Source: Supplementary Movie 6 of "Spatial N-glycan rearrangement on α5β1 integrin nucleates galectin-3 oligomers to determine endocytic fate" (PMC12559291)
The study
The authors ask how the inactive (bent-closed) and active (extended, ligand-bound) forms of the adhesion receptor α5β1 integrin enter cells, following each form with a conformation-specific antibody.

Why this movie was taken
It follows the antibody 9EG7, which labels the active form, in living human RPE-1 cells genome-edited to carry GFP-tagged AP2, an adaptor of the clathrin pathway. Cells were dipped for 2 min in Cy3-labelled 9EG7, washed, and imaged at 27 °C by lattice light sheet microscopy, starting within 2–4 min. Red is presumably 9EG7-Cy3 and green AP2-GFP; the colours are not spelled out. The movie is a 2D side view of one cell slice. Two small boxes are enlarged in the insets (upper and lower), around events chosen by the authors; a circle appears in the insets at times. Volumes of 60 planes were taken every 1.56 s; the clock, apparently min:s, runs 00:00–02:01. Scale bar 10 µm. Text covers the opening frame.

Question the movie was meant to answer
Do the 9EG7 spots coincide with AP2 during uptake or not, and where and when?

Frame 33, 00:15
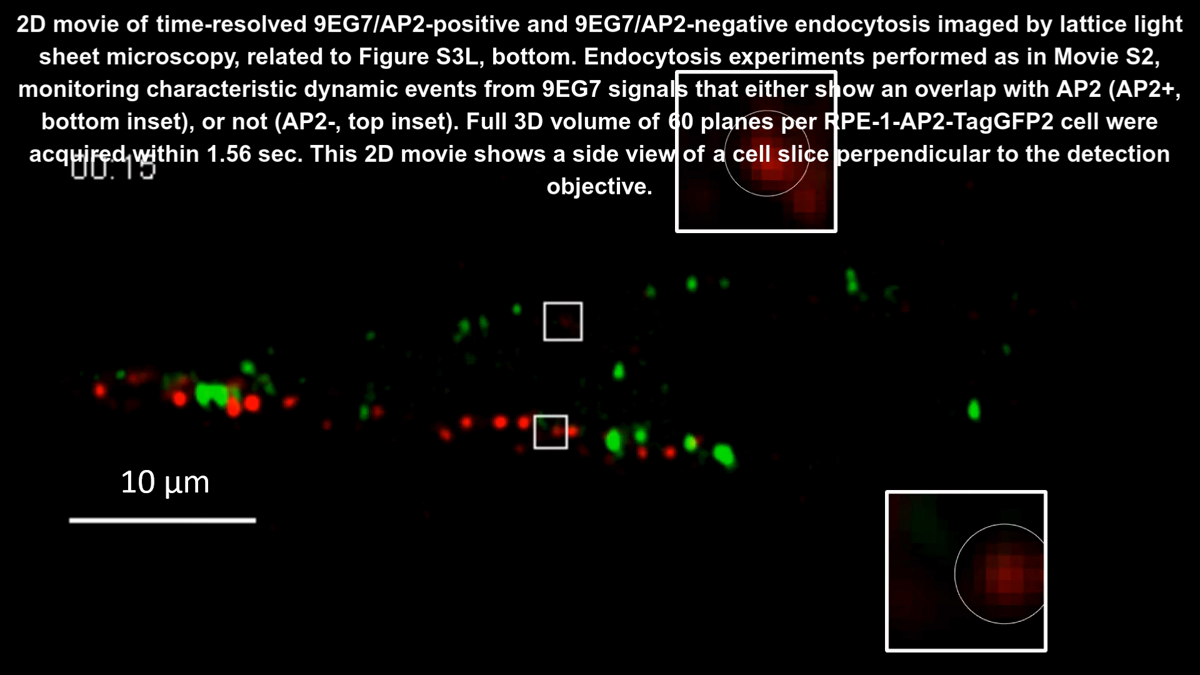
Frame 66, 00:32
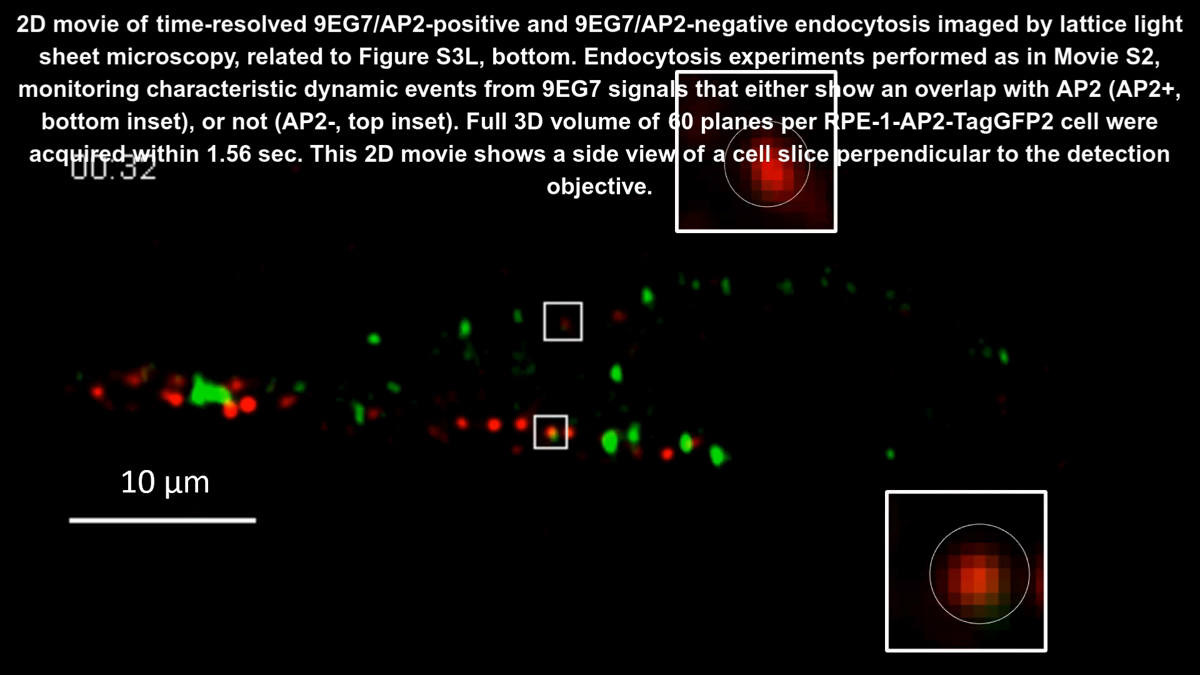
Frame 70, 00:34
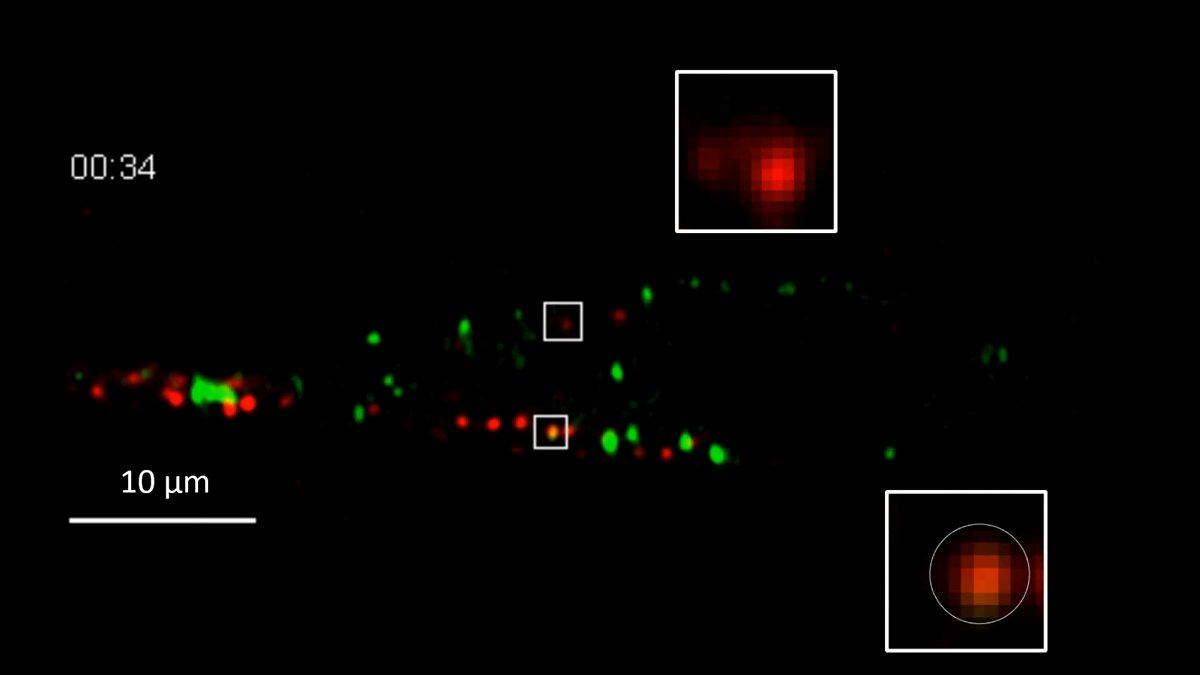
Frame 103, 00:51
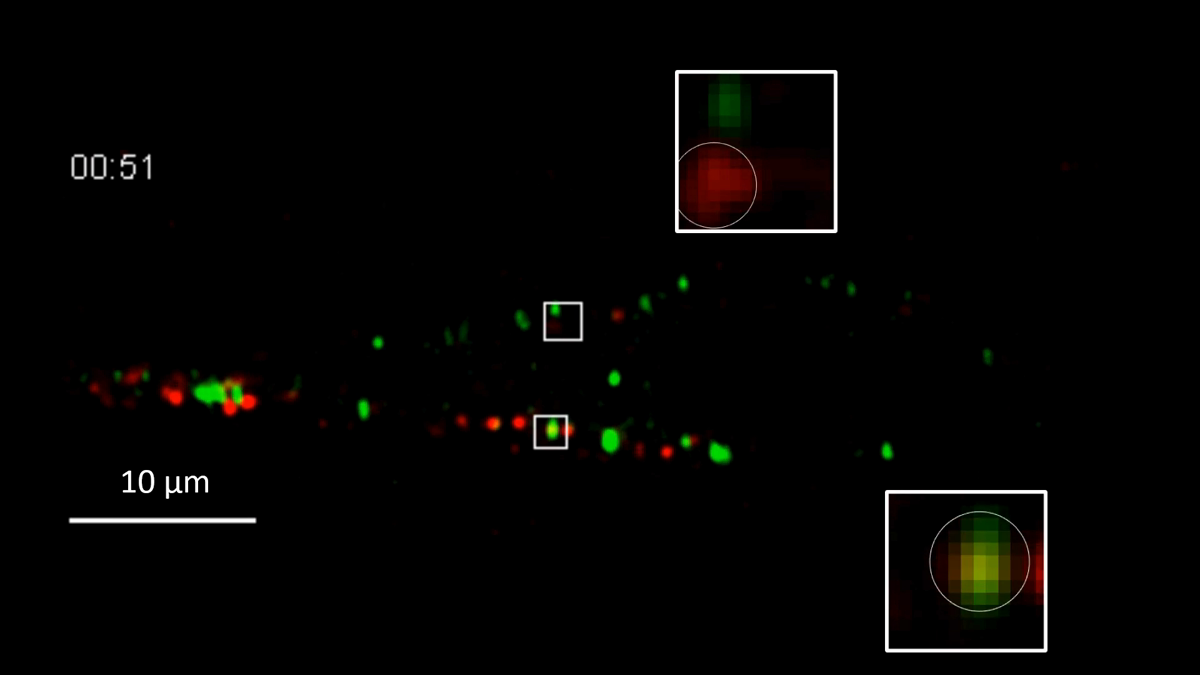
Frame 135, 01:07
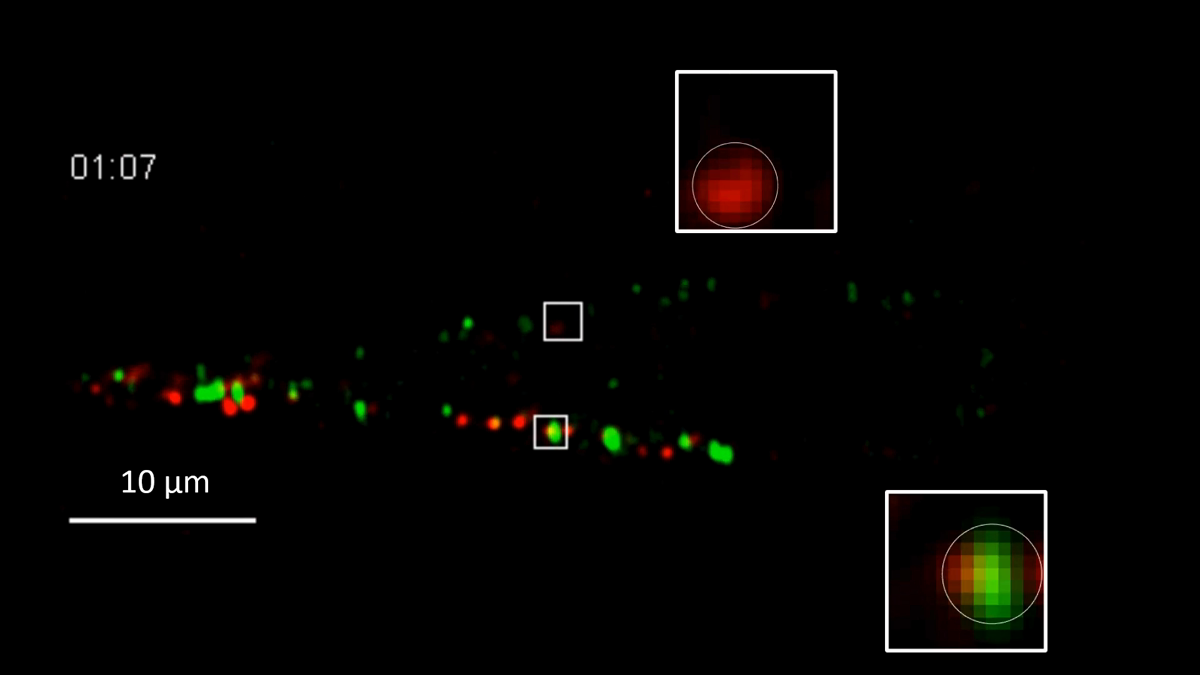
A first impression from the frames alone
Bright AP2 structure deep inside the cell profile, with a second one later nearby. Seen: a compact, bright AP2 spot is present by about frame 14, stays strong to about frame 111 and lingers weakly to about frame 160. It lies several micrometres from both AP2 lines. It sinks by under 1 µm and carries no clear 9EG7. From about frame 194 another AP2 spot appears at similar depth, roughly 1.5-2 µm to the side. The notes do not discuss either. Known: AP2 coats normally form on plasma membrane, and RPE-1 cells can have a deep ciliary pocket beside the nucleus where clathrin-coated pits gather. Inference: these spots may mark a plasma membrane invagination such as a ciliary pocket. A side wall or fold cut by the slice, or an AP2 aggregate, is also possible.

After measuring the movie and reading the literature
A lone AP2 spot midway through one cell
In one living human cell, a bright spot of the uptake adaptor AP2 builds up, lasts about 80 seconds and fades at a place that looks midway between the cell's upper and lower surfaces; it may be an ordinary coated pit on an unseen fold of the outer membrane, but a single tilted image slice cannot show that.

One cell, one slice: the movie contains one strong and one weak AP2 spot that appear to float between the upper and lower AP2 lines. Their membrane and their cause are untested, because the movie has no neighbouring planes, membrane dye or cilium marker.

AP2 normally assembles on the plasma membrane, so such a spot deserves a look. The strong one is real. It rises from near background at frame 6 to near display saturation by about frame 34, stays bright to about frame 111, dims, briefly recovers and disappears near frame 170, about 80 s in all. It lies 3-4 µm from each AP2 line within the picture and carries no visible 9EG7. It sinks about 0.9 µm while reference regions shift vertically by at most about 3 px; an AP2 spot on the upper line also moves down, so local cell movement may contribute. The second spot is weaker and flickering, from about frame 194, about 2 µm to the right, with no path linking the two. Both lie in faintly speckled cytoplasm beside the dark dome, probably the nucleus.

The intensity history matters more than the depth. The spot builds gradually almost in place, holds and vanishes. AP2 pits timed in other cells last about 60 s, and AP2 is described as not going to internal membranes (PMC2731173). A coated pit on some membrane crossed by the slice is my best guess, about 60%. Against it: 78 s exceeds the 90th percentile (63 s) of 80 tracks here, the dip and recovery do not fit one simple pit, and movement through the thin slice could give a similar curve.

The depth is also less striking than it looks. The stated step conversion, 600 nm to 325 nm, implies a plane inclined about 33° to the glass. If the panel is a raw plane, 3-4 µm on screen is about 2 µm of height, and membrane could lie close by in planes not shown.

A ciliary pocket is possible. Deep pockets are known in RPE-1 (PMC4972980) and clathrin pits or vesicles are reported at pockets in other cells. But nothing here marks a cilium, no starvation is described, and 12.5% of unstarved cells were ciliated in that study. I hold it at about 10%.

Movie 5, the only comparable view, shows no such spot (0 of 1). The text I searched does not mention one. Supplementary Fig. 3L, which shows this experiment, was not provided. This is a confirmed single-cell observation of modest interest.

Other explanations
1. Ciliary pocket with coated pits (a special case inside the best explanation), about 10%. For: most RPE cilia emerge only partly and have a deep pocket (PMC4972980); clathrin pits occur at pockets (PMC3555766); position beside the presumed nucleus; two sites. Against: no cilium or membrane marker; no starvation step described (seeded 24 h before imaging), and 12.5% of unstarved cells were ciliated; two sites about 2 µm apart could equally lie along any fold.

2. Intracellular AP2-bearing vesicle or AP2 aggregate, including one moving through the slice, about 25%. For: no membrane visible; 0.9 µm sinking; dip and recovery; longer than most spots. Against: build-up from near zero and disappearance in 80 s is unlike a stable aggregate, and a coated vesicle is expected to uncoat within seconds (established knowledge).

3. Autofluorescent granule, about 8%. For: beside the nucleus. Against: green only, on-off behaviour. Not tested by any unlabelled control.

4. Drift, compression, splice, deconvolution ghost or light from another plane, about 7%. Against: present in many consecutive volumes, vertically elongated, reference regions within about 3 px.

Best explanation (60, including rival 1) plus rivals 2-4 add to 100; all shares are judgement.

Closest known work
Nearest opened: PMC2731173 (passages). AP2 pits last about 60 s; AP2 is described as not directed to internal membranes. Same: growth, plateau and loss. Differs: top and bottom surfaces, not mid-depth. What is left as new: only the apparent mid-depth position, in 1 cell.
PMC4972980 (opened, passages): deep ciliary pockets and partial or intracellular cilia of about 4 µm in RPE-1. Same: cell line, invaginated plasma membrane. Differs: no AP2 dynamics in the passages read.
PMC3555766 (opened, whole abstract): TGFβ receptors with clathrin-coated pits and vesicles at the ciliary pocket. Differs: fibroblasts and stem cells, no live AP2 described.
PMC11045789 (opened, passages): Numb at the ciliary pocket with clathrin-coated vesicles in NIH3T3. Differs: cell type, no live AP2 in the passages read.
PMC4518669 (not opened): ciliary-pocket clathrin endocytosis, RPE cells mentioned.
Molla-Herman et al. 2010 (ciliary pocket, RPE-1) is remembered only and was not found by the search: a lead, not a test.

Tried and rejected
Whole-image drift: rejected; vertical shifts under 1 px (red row) to about 3 px (other regions), against 16 px for the spot; sideways shifts reach about 6-10 px over the movie.
Splice: only the regular repeats of each volume.
Spot 2 as spot 1 having moved: no connecting track and a gap of more than 20 frames.
9EG7 on the spot: red at most 6.
Same spot in Movies 3 and 4: cannot be read from the renders.
First tracking of Movie 5 was spoiled by caption text; replaced by text-free volumes, where surface spots were detected and no mid-depth spot was.
Not run: a matched comparison of rise times with surface spots.

